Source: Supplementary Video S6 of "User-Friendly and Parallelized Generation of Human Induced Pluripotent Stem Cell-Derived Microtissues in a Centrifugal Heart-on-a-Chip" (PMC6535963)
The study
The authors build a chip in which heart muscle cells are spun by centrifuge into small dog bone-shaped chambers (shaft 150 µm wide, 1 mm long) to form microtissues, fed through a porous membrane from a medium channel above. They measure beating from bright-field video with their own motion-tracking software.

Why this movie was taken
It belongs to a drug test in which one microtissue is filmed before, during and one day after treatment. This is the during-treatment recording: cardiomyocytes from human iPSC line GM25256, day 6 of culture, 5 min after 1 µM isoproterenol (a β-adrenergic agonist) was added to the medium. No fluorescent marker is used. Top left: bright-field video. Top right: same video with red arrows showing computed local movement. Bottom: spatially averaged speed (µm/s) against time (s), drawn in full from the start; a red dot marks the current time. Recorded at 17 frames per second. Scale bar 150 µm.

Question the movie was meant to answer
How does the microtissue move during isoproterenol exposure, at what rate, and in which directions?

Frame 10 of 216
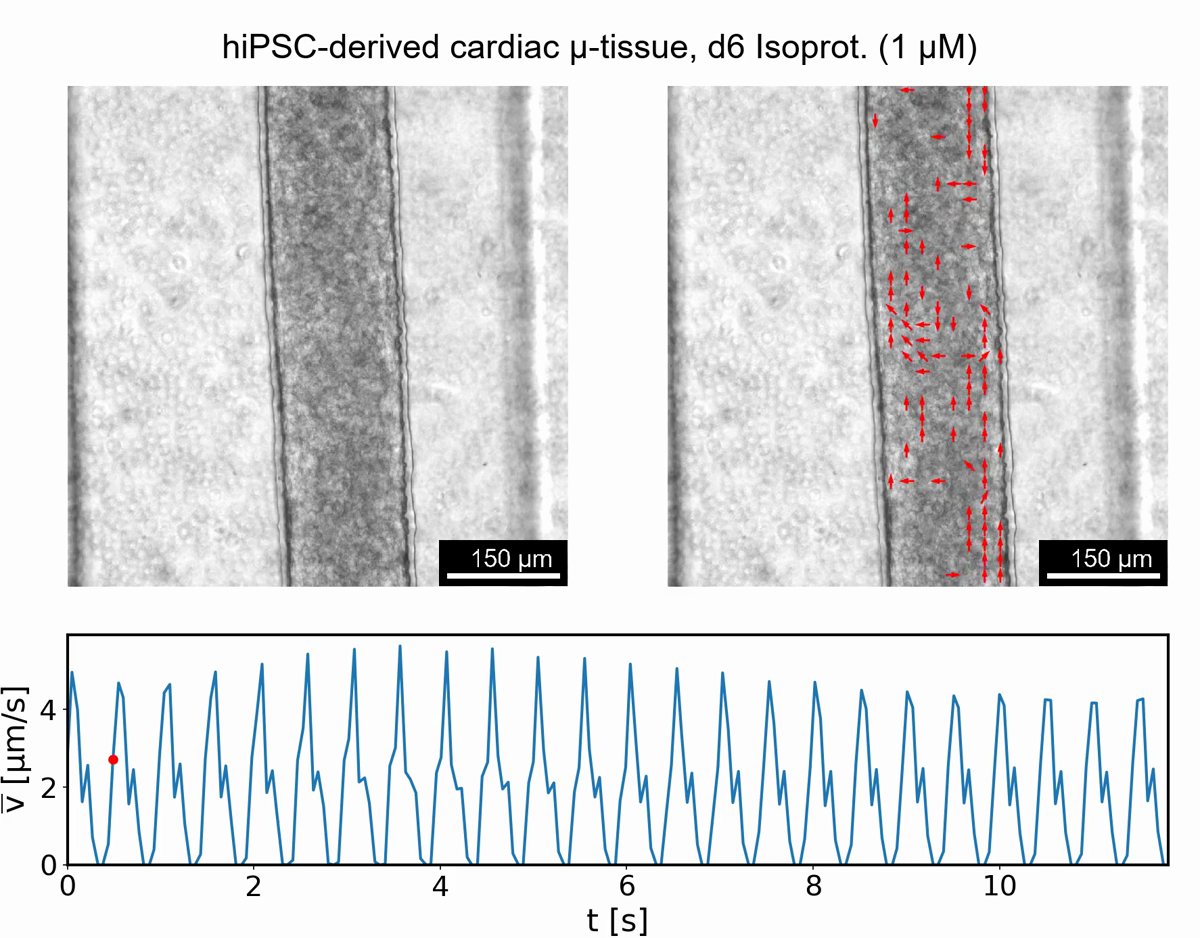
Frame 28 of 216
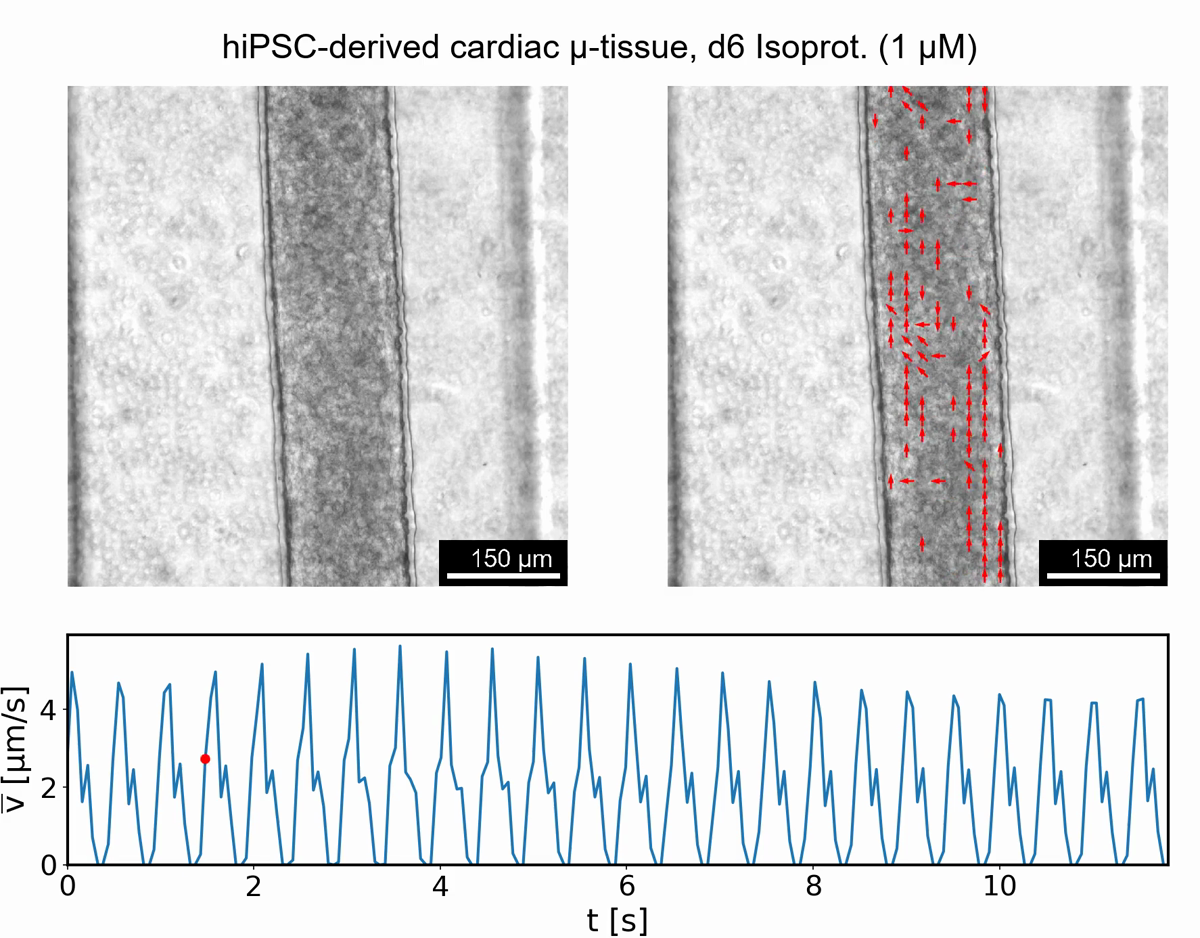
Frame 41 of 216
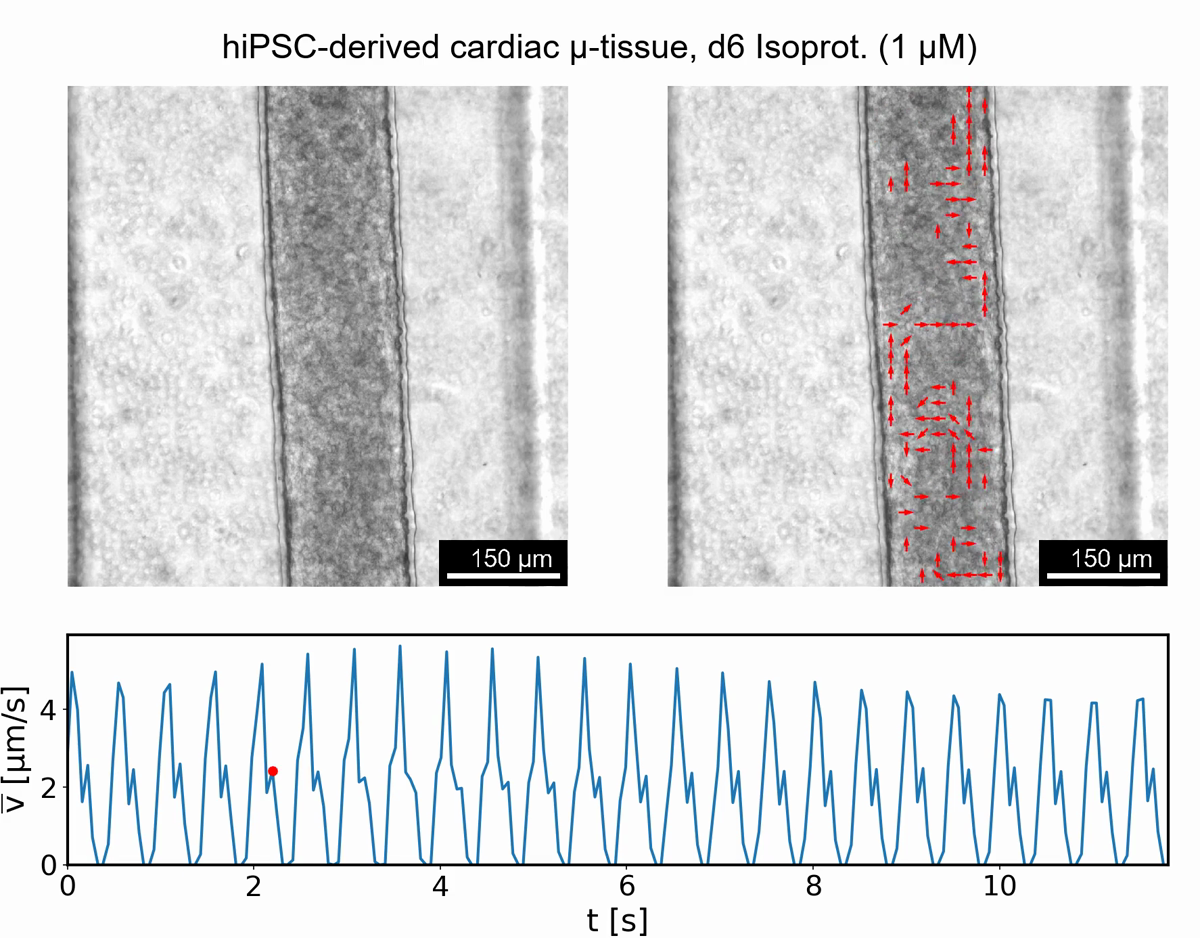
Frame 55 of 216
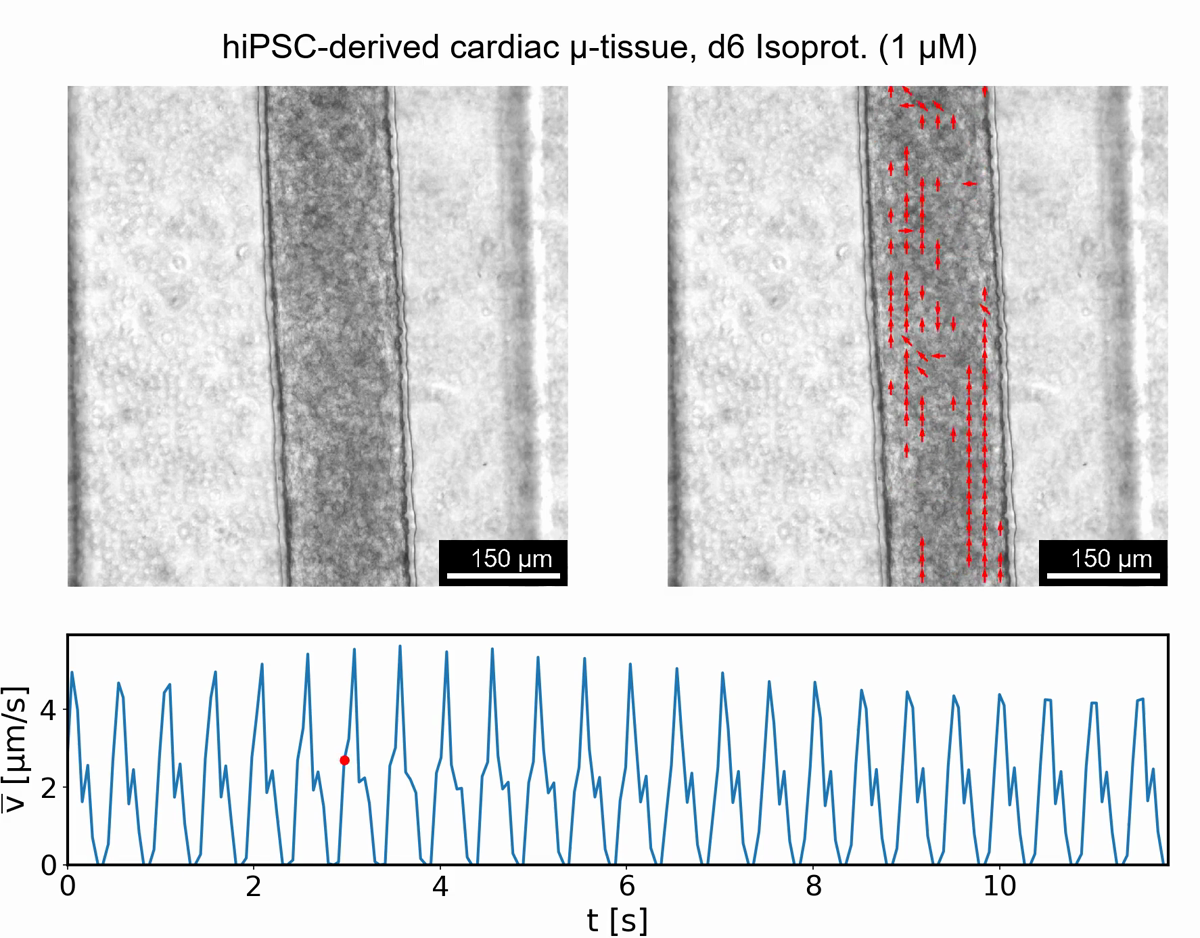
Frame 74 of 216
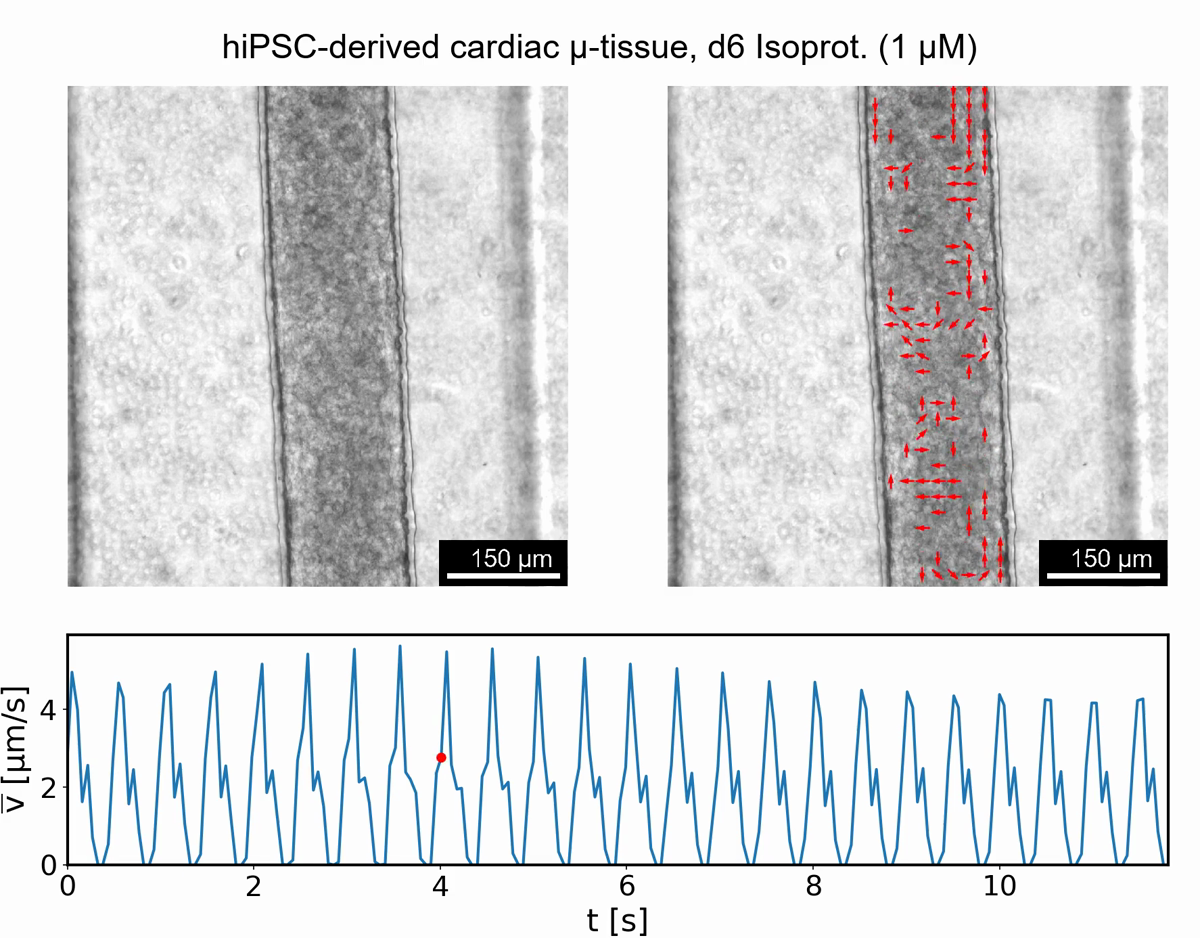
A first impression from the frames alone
The upper end leads at every stage of the beat, which suggests a slow travelling delay rather than only uneven force. Frames: the upper end stirs first while the rest is still (18, 36). It turns downward while lower wall cells still rise (10, 74, 83). It moves back up while lower wall cells still move down (58) or mid-tissue is still mixed (13, 31). It is quiet first while mid-tissue and lower cells finish recoiling (6, 33). Inference: uneven force alone could explain one of these lags, but the same order at onset, reversal, recoil and stop looks like a phase delay along the shaft of about one 55 ms sample or less. Note 1 dismissed conduction because normal speeds would cross the field within about one frame. Unusually slow spread through poorly coupled young cells, or delayed mechanical recruitment, is therefore still possible. Passive pulling by tissue beyond the field remains the main rival.

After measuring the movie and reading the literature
Top of heart strand leads, without travelling wave
In a beating strand of lab-grown heart muscle the visible upper end moves, reverses and settles roughly 20 to 55 milliseconds before the lower-middle part, but the lower end is often early too, and uneven local shortening added to a shared pull fits this movie better than a slow wave, though the cause is untested.

What is seen is a regional timing difference; what causes it is untested, because no electrical, calcium or force signal was recorded.

I aligned 23 beats of this movie, sampling the average beat more finely than one 55 ms frame, and timed eight bands from the authors' arrows and my own tracking. The upper end leads the lower-middle by about 0.4-0.6 frame at onset, 0.9 at reversal and nearly 1.0 at arrow stop. By arrows this holds in 3 of 3 recordings of the drug series at onset and stop, so the drug did not create it. In S7 the tracked top band disagrees: it rises last.

The first reader's order does not run cleanly to the lower end. The bottom starts before the middle in 3 of 3 recordings and reverses before it in 2 of 3 (one unresolved). Its arrows stop before the middle in 2 of 3, but by tracked displacement in none. In the main movie arrow onset is early at the top and flat below; tracked onset, and arrows in S5 and S7, rise more gradually. Stop times also differ by 0.50 frame between left and right halves, nearly as much as between top and bottom halves, so stopping order is not purely lengthwise.

Other tissues agree in part. In S2 the top leads at onset and both ends stop early; in S3 onset is simultaneous within 0.1 frame, yet the top stops early. An early stop at the top in 5 of 5 shaft movies may reflect chamber geometry or image position.

The best explanation, about 60%, is that the strand is first drawn upward together while uneven local shortening moves upper bands down and keeps lower-middle bands up. With no delays this fits 97% of lengthwise motion here and the reversal times (r=0.97); one shape with free delays fits 88%. Against it: it has an extra time course, was not cross-validated, the rival's delays hit search limits, and it reproduces reversal times poorly in S5 and S7 (r about 0.55). It does not explain the small top onset lead. True regional activation differences remain at about 22%, slow conduction at about 9%.

The nearest paper opened found, in heart-cell sheets, that contraction order need not follow electrical order, with paced conduction of 19-23 cm/s; at that speed excitation crosses this field in about 3 ms. In the passages and figures read (3, 5, 6, 7), including Fig 7A of this movie, the source paper gives no timing along the shaft.

Verdict: a real, partly ordered timing difference; slow conduction is not supported but not excluded. Fast calcium or voltage imaging of the whole dog bone would decide.

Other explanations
(a) Slow electrical spread down the shaft, ~9%. For: top-to-b4 displacement onset rises fairly gradually in main and S5 (and arrow onset in S5, S7), ~0.42 frame or 23 ms over ~310 µm, about 1.3 cm/s (calculated). In S7, arrow stop hardly turns back at the bottom. Against: tracked onset turns back toward the bottom in 3 of 3; main arrow onset is flat over b2-b7; stage lags are unequal; published hiPSC-CM sheets (older, 2D, paced) conducted at 19-23 cm/s, ~3 ms across this field.

(b) Regional differences in activation, excitation-contraction delay or relaxation, including entry from both ends, ~22%. For: both ends precede the middle at tracked onset in main and S5, and in S7 if the noisy top band is left out; stop times vary by region and across the width. Against: the bottom first moves up, so the lower knob is not simply pulling first.

(c) Arrow threshold or compression as sole cause, ~5%. For: 1-px matching hides weak motion; top-band tracking is noisy, and in S7 contradicts the arrows. Against: in the main movie the larger-amplitude lower-middle bands are the later ones, and tracking agrees with arrows.

(d) Rolling shutter or other image-position effect, ~4%. For: top stops early in 5 of 5. Against: S3 onset is flat, and main and S5 reversal lags differ (0.86 v 0.38). Camera not stated.

(e) Isoproterenol as cause of the order: not supported, since the order precedes the drug; only the reversal lag is larger on drug (n=1 on-drug recording).

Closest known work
Nearest, PMC7511828 (opened, a check, passages): hiPSC-CM sheets, 150 Hz motion vectors with electrodes. Spontaneous excitation spread one way, yet contraction started at multiple sites and relaxation from the centre; mechanical start order did not necessarily follow electrical order; passive stretch suggested; paced conduction 0.19-0.23 m/s. Same: mechanical order depends on position. Differs: 2D sheet, direct electrical recording. Left as new here: only that such an order is seen along a dog bone strand and recurs around isoproterenol.
PMC4837370 (opened, a check, passages): dog bone micro-heart muscle, uniaxial motion, knobs pinned; no timing along the shaft in the passages read.
PMC7031392, PMC7070090 (abstracts only): travelling waves in hiPSC-CM tissue rings.
PMC9830584 (abstract only): voltage, calcium and mechanical waves in hiPSC-CM layers.

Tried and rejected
Fixed-period folding failed (degenerate 9.00). Polynomial phase in S5/S7 gave ~1-frame errors and a falsely flat S5 reversal, replaced by checks. Top-bottom regression dropped: profile not monotonic. SVD rank rejected as a test (a small delay also gives two modes). A 20% velocity threshold was unusable in the main movie. The left-right control was clean at onset (0.10 frame or less) but not at stop in main (0.50). S8 onset by band too coarse: tissue 5 suggests one knob first, others mixed. Not done: single-beat counts, cross-validation of the two models.

